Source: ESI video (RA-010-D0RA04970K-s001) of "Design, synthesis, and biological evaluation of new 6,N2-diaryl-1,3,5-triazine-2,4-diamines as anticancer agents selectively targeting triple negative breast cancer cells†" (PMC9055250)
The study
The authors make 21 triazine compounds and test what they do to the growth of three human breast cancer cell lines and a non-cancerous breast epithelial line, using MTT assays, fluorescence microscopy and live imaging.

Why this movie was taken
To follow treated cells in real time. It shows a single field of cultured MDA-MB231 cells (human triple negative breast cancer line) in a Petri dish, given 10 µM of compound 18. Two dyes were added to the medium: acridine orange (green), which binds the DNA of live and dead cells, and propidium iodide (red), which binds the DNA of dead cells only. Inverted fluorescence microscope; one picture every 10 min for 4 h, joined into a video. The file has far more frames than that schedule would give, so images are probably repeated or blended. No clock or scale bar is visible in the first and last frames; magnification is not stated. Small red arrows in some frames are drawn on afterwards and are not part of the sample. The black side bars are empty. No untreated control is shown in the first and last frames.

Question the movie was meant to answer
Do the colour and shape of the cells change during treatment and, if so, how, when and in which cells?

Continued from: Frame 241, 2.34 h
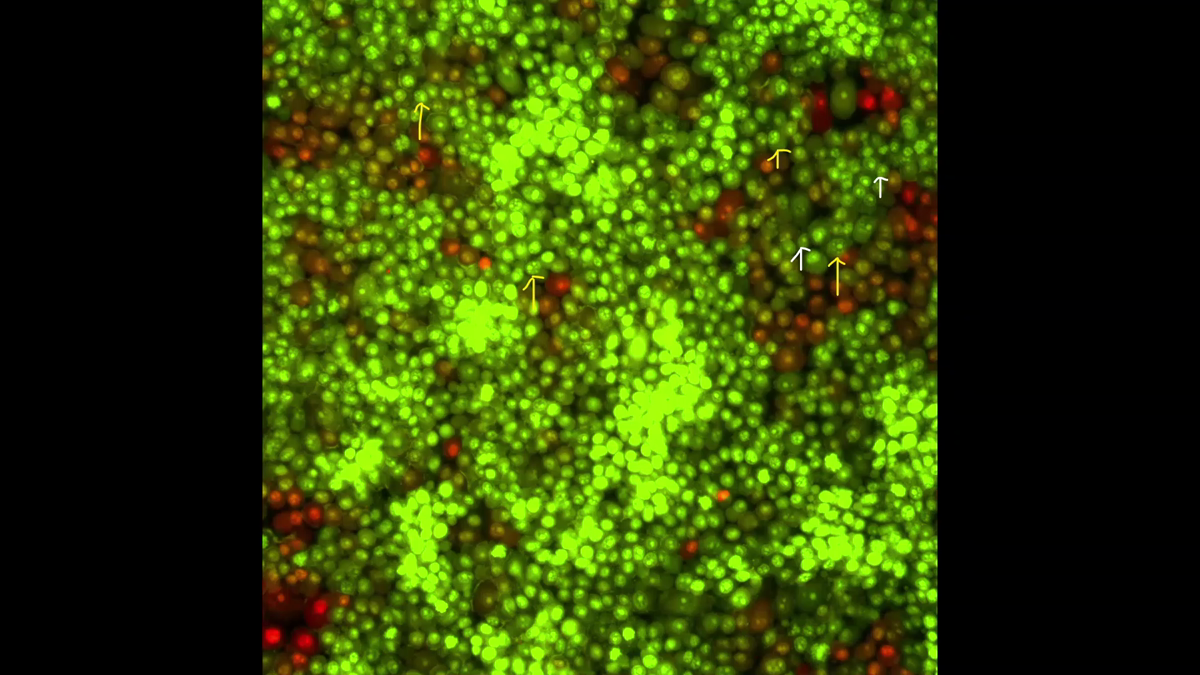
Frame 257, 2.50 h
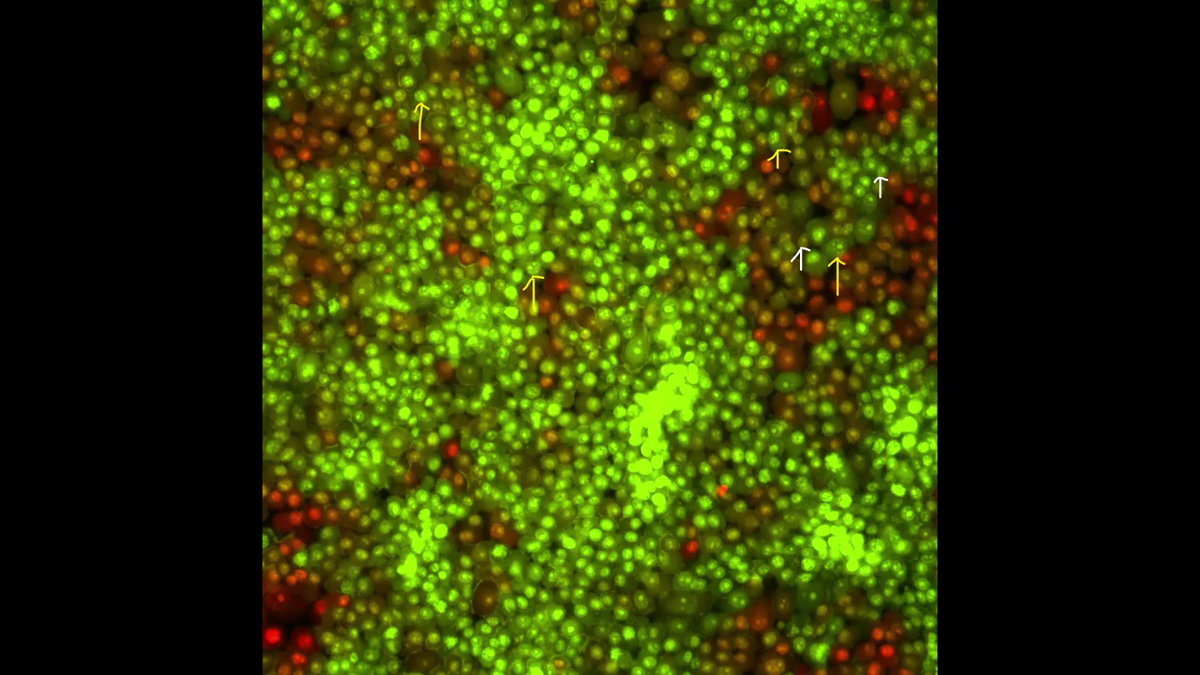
Membrane failure keeps spreading: nuclei standing out with propidium iodide rise from about 15% to 24%, in the thinned right-hand area, the lower right, below the central arrow and among new single cells. The large pale cell in the upper-right gap, which had kept mainly acridine orange, now gains propidium iodide. Loss of acridine orange has meanwhile reached most of the piled clumps, ahead of membrane failure there. It comes in two steps, near 2.35 and 2.50 h, confirming that the earlier lull was a held image. The upper and left-hand clumps resolve into separate nuclei with visible nucleoli, while only the core of the central clump stays saturated.

Nuclei that have admitted propidium iodide retain roughly two-fifths of their early acridine orange, whereas those still excluding it keep most of theirs. That coupling favours injury and quenching by propidium iodide over bleaching as the main cause, though saturation may hide earlier losses. Some of the first cells to leak, in the lower-left gap, begin to lose the dye-filled cytoplasm around their nuclei, as if emptying. Most nuclei stay whole, without fragmentation.

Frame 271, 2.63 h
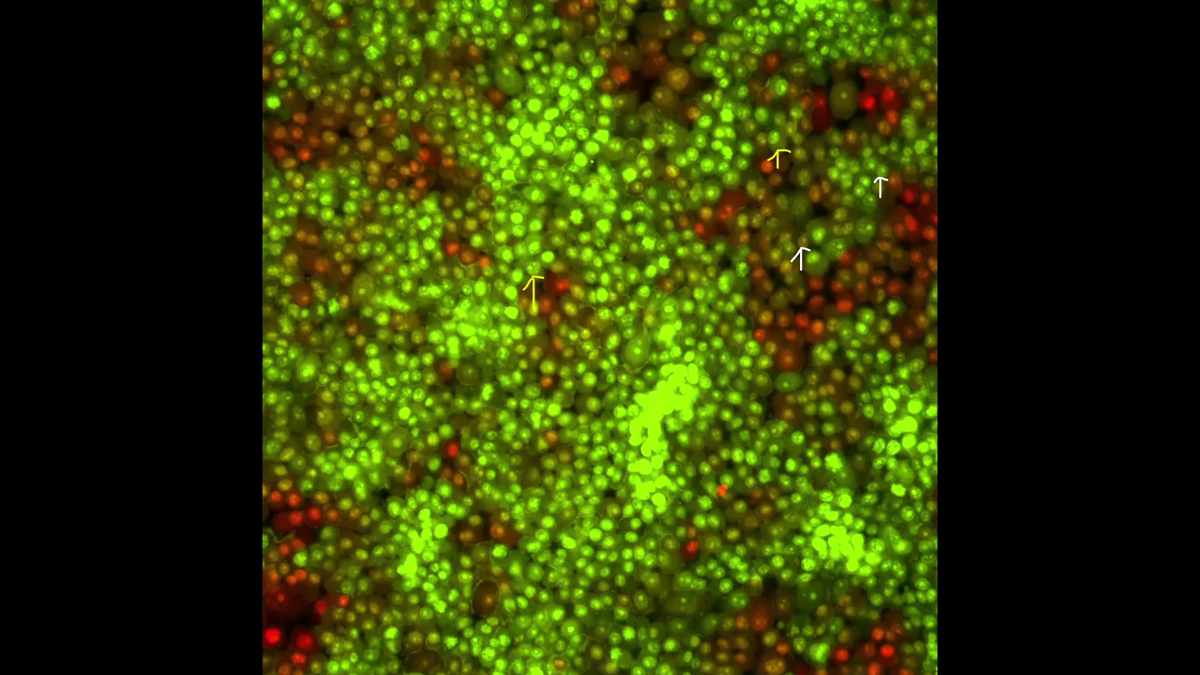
The cells show no detectable change over these eight minutes. The same nuclei hold propidium iodide, acridine orange fades no further, and the core of the central clump stays saturated, while two drawn arrows fade out. As in the earlier lull, a single picture is probably being held, so this is no evidence that membrane failure has slowed or that surviving cells have stabilised.

With an arrow gone from the thinned right-hand area, one cell beneath its tip is easier to read: it keeps acridine orange in several bright spots and largely excludes propidium iodide, although its immediate neighbour has admitted the dye. Injury is therefore not simply uniform within a patch; cells probably differ in sensitivity or in how far they have progressed. The spots could be condensing chromatin or multiple nucleoli, and without visible breakup they do not establish apoptosis.

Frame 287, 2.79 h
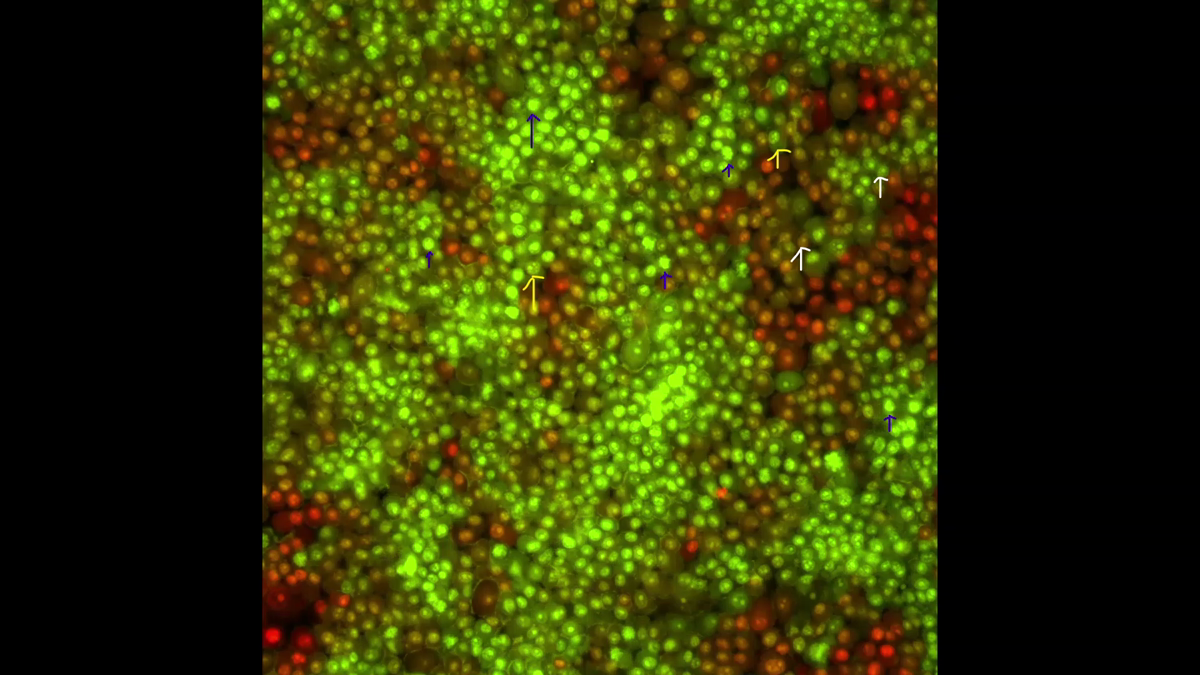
Membrane failure advances again while the last saturated clumps lose acridine orange. Allowing for acridine orange's own constant share of the long-wavelength display, nuclei standing out with propidium iodide rise from about 27% to 34%, partly within existing groups and partly as weak signal in new cells on the left, around the lower centre and at clump margins. The gain is easy to miss because falling acridine orange offsets it in the combined brightness.

Acridine orange drops in two steps, near 2.64 and 2.79 h. The lower limb of the central clump separates into individual nuclei and its saturated core shrinks to a remnant, and the lower-right clump resolves into nuclei with visible nucleoli. These clump cells still mostly exclude propidium iodide, so acridine orange loss can precede membrane failure. It began in sparse areas and reached the clumps about an hour later, which fits advancing injury better than uniform bleaching, though bleaching may add to it. A few compact or rosette-like nuclei stay brighter than fading neighbours, as dense mitotic chromatin would, and none divides or breaks up.

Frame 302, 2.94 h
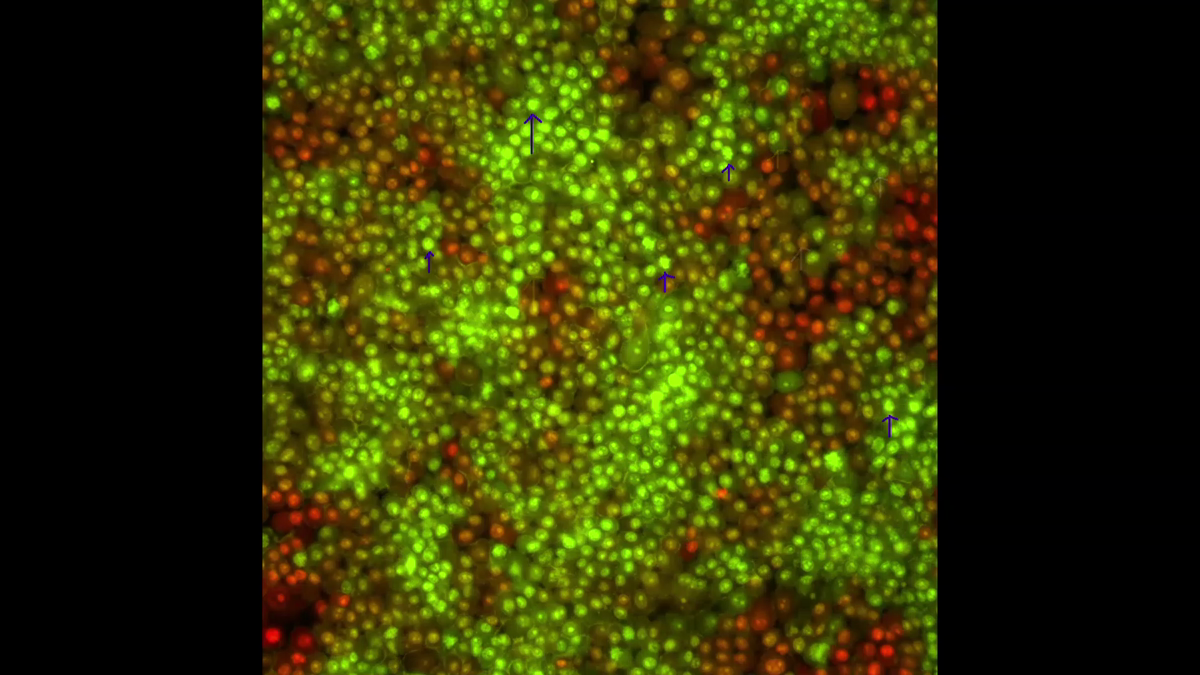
The cells lose another increment of acridine orange and more of them admit propidium iodide. After a held picture, both changes arrive in one step near 2.94 h. Allowing for acridine orange's share of the long-wavelength display, the median nucleus carries about 30% more propidium iodide than before the step, and nuclei that stand out with it reach about 38%. The newcomers are weakly labelled cells on the left and around the lower centre, so their mixed look reflects real, partial entry as well as fading.

Most of the central clump's saturated core separates into individual nuclei, and nucleoli emerge in the cells below it. These nuclei stay whole and in place, and the clumps remain the least labelled parts of the sheet. The single step reflects sampling, not the true rate. The rosette-like nuclei above the centre and near the lower-right clump keep their shape, neither dividing nor fragmenting, so a stalled mitosis is likely, with early apoptosis not excluded.

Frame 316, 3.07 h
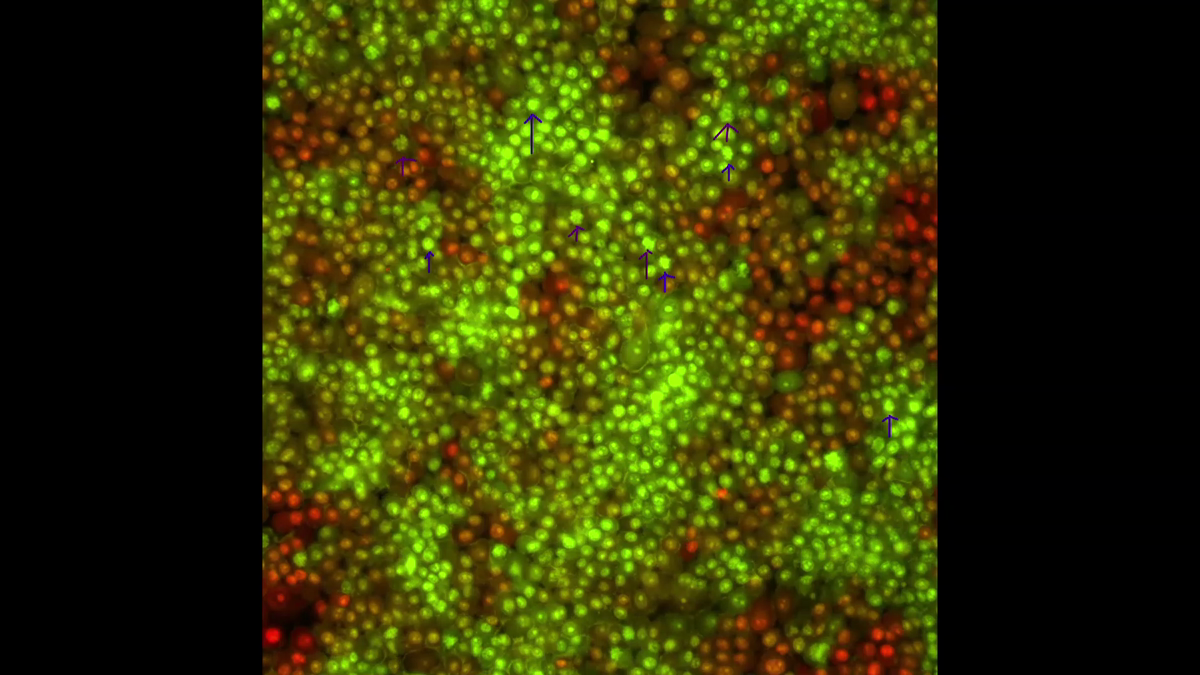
The cells show no detectable change over these eight minutes: no nucleus newly admits propidium iodide, acridine orange fades no further, and the remnant of the central clump stays bright. Only drawn arrows appear and lengthen, so one picture is again probably being held and the cells' true rate of change cannot be judged.

The new arrows draw attention to cells with lumpy or unusually bright chromatin. The rosette-like nucleus in the upper-left band still holds mainly acridine orange although leaking cells lie close by, and the one above the centre sits among cells that mostly exclude propidium iodide. If the upper-left nucleus is the rosette first unmasked near 1.8 h, it has kept its form for over an hour. In other cultured cells an unperturbed mitosis usually finishes in about that time, so stalled mitosis or early apoptotic condensation becomes somewhat likelier than normal division. No nucleus visibly fragments, so the marking itself does not establish apoptosis.

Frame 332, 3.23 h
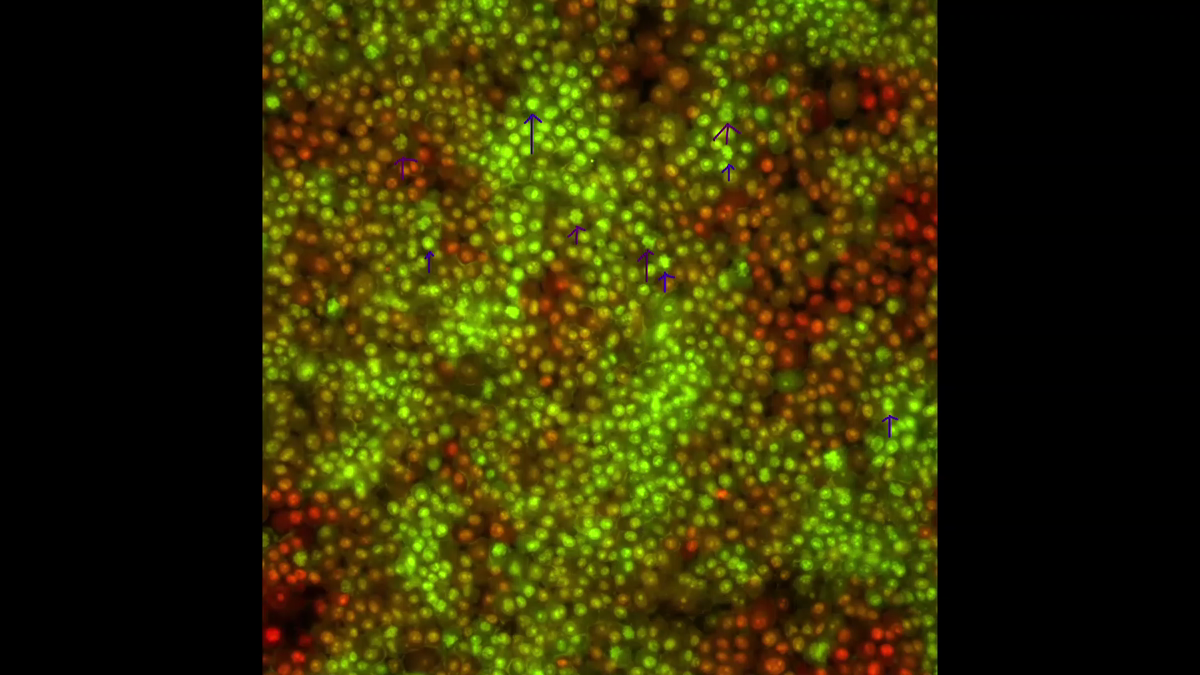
Membrane failure takes another clear stride: nuclei standing out with propidium iodide rise from about 38% to 46%, in two steps near 3.08 and 3.23 h, each with a further fall in acridine orange. Weak signal now reaches nuclei across the left and lower centre, while the clumps lag. The core of the central clump, still a bright remnant before, resolves almost entirely into nuclei.

A large, pale, swollen cell above the central clump disappears at 3.08 h. One picture earlier it had a rounded body, a distinct nucleus and mainly acridine orange signal; in the next its body is gone and a faint spot and part of its outline remain. It showed no strong propidium iodide first, so it probably burst and lost its contents between pictures, although detachment is possible. In the lower-left gap, one of the first cells to leak loses much of its propidium iodide and its dye-filled cytoplasm at the same time, which fits emptying of a dead cell, with bleaching as an alternative. One such loss cannot be tied to compound 18. The rosette-like nuclei neither divide nor fragment.

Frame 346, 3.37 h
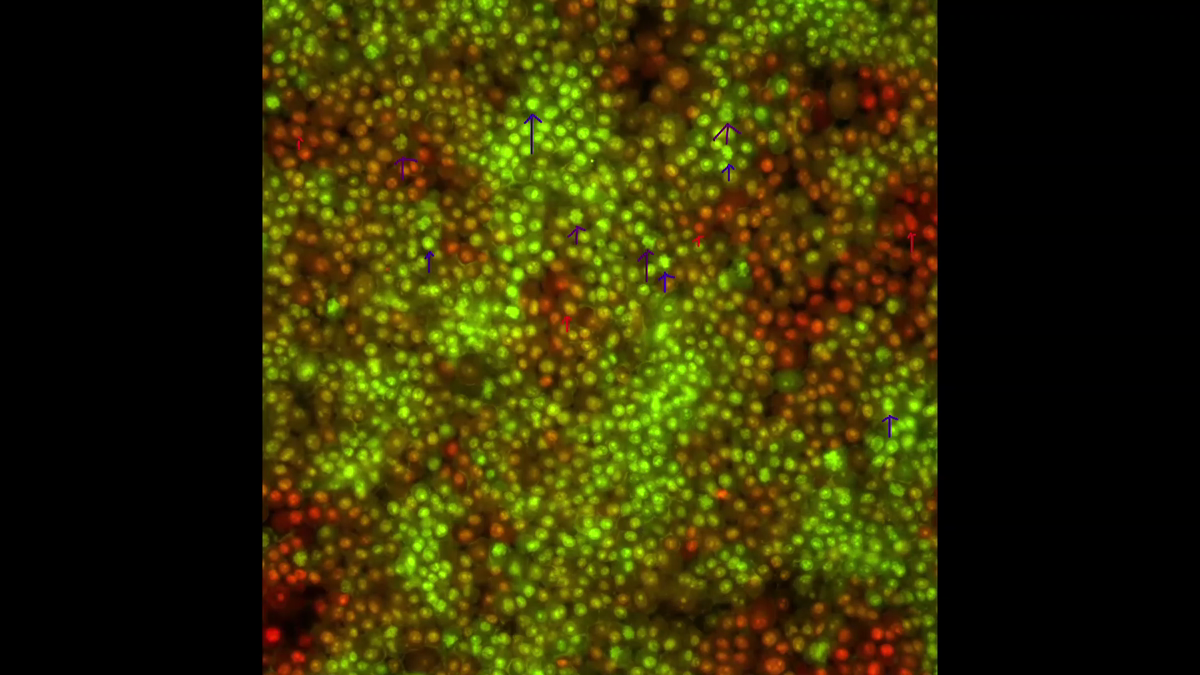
The cells show no detectable change over these eight minutes: no further nucleus admits propidium iodide, acridine orange stays level, and the rosette-like nuclei keep their form. Only newly drawn arrows appear, so one picture is probably being held again and membrane failure cannot be said to have paused.

The new arrows pick out groups holding propidium iodide at the upper left, beside the centre, right of centre and at the right edge, and they invite a comparison. Most leaking nuclei there are whole, round and fairly smooth, whereas the lumpy or rosette-like nuclei marked earlier still hold mainly acridine orange. Visible clumping therefore does not look like a required step before leakage in most cells. The two forms could be different fates, such as necrosis-like membrane failure beside mitotic arrest or early apoptosis, or the same fate at different stages. Blur and ten-minute sampling could hide brief condensation, and compound 18's share remains unknown without an untreated control.

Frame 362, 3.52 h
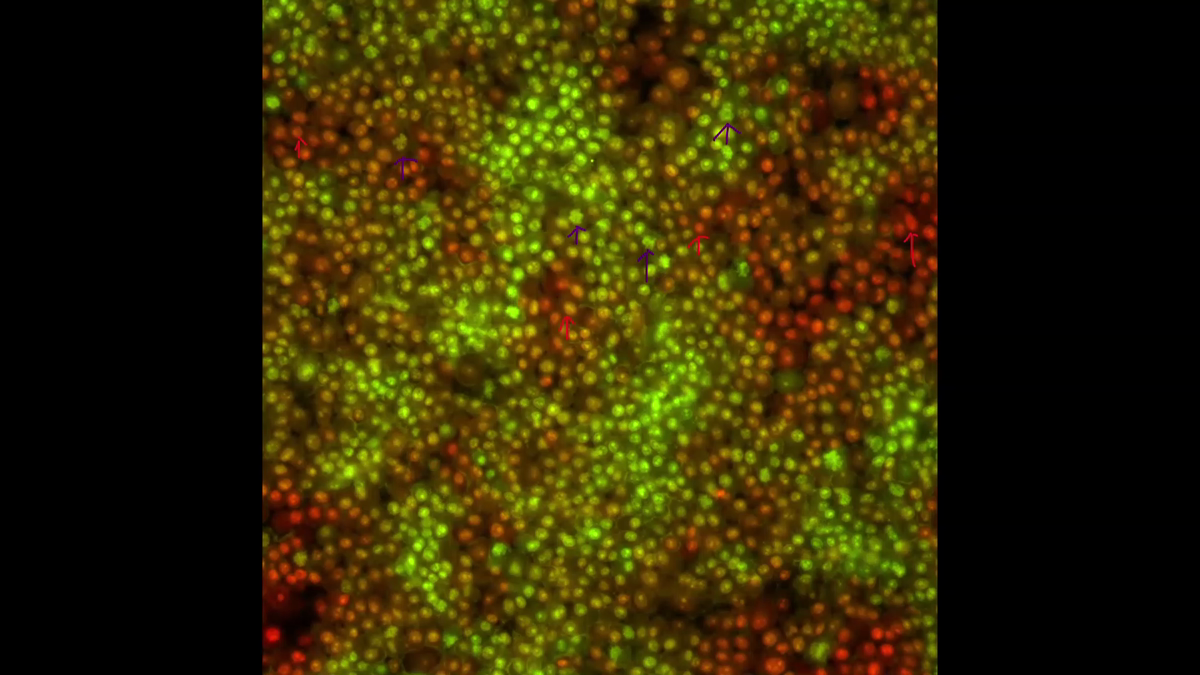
More cells admit propidium iodide as acridine orange falls again. Nuclei that stand out with it rise from about 48% to 55%, in two steps near 3.38 and 3.52 h, and the median nucleus gains about a fifth. The strongest groups change little, so the advance is in weakly labelled cells of the open sheet, on the left and around the lower centre, and in what remains of the central clump. Their mixed look therefore reports partial entry and not fading alone, although a mixed nucleus does not give the moment of death.

Below the thinned right-hand area, a large, pale cell keeps acridine orange and admits only a little propidium iodide, although the large cell touching it is strongly labelled. Large size or a sparse position alone therefore does not decide when a membrane fails. The rosette-like nuclei still hold their form, above the centre, in the upper-left band and near the lower-right clump, neither dividing nor visibly fragmenting, so arrest is likelier than a normal mitosis, with early apoptosis still possible.

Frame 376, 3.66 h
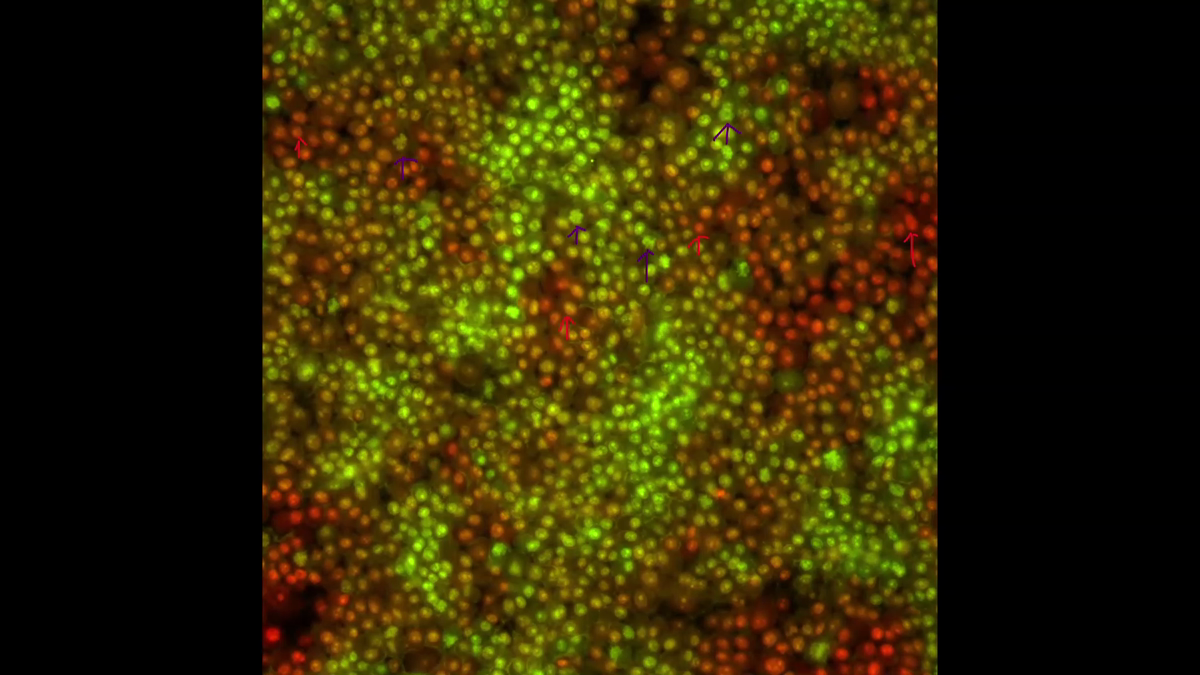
The cells show no real change: one picture is held for the whole interval. The leaking groups at the lower left, beside the centre and on the right keep the same members and strength, acridine orange stays level, and no nucleus clearly begins to admit propidium iodide. This says nothing about whether membrane failure has slowed.

Just right of centre, a cell with several bright acridine orange spots, probably the one noted at 2.63 h, still largely excludes propidium iodide while many cells beside it have admitted the dye. Its chromatin or nucleoli have thus stayed clumped for about an hour without visible breakup or leakage. That fits a slow or stalled state better than rapid apoptotic fragmentation, but does not identify its cause or implicate compound 18.

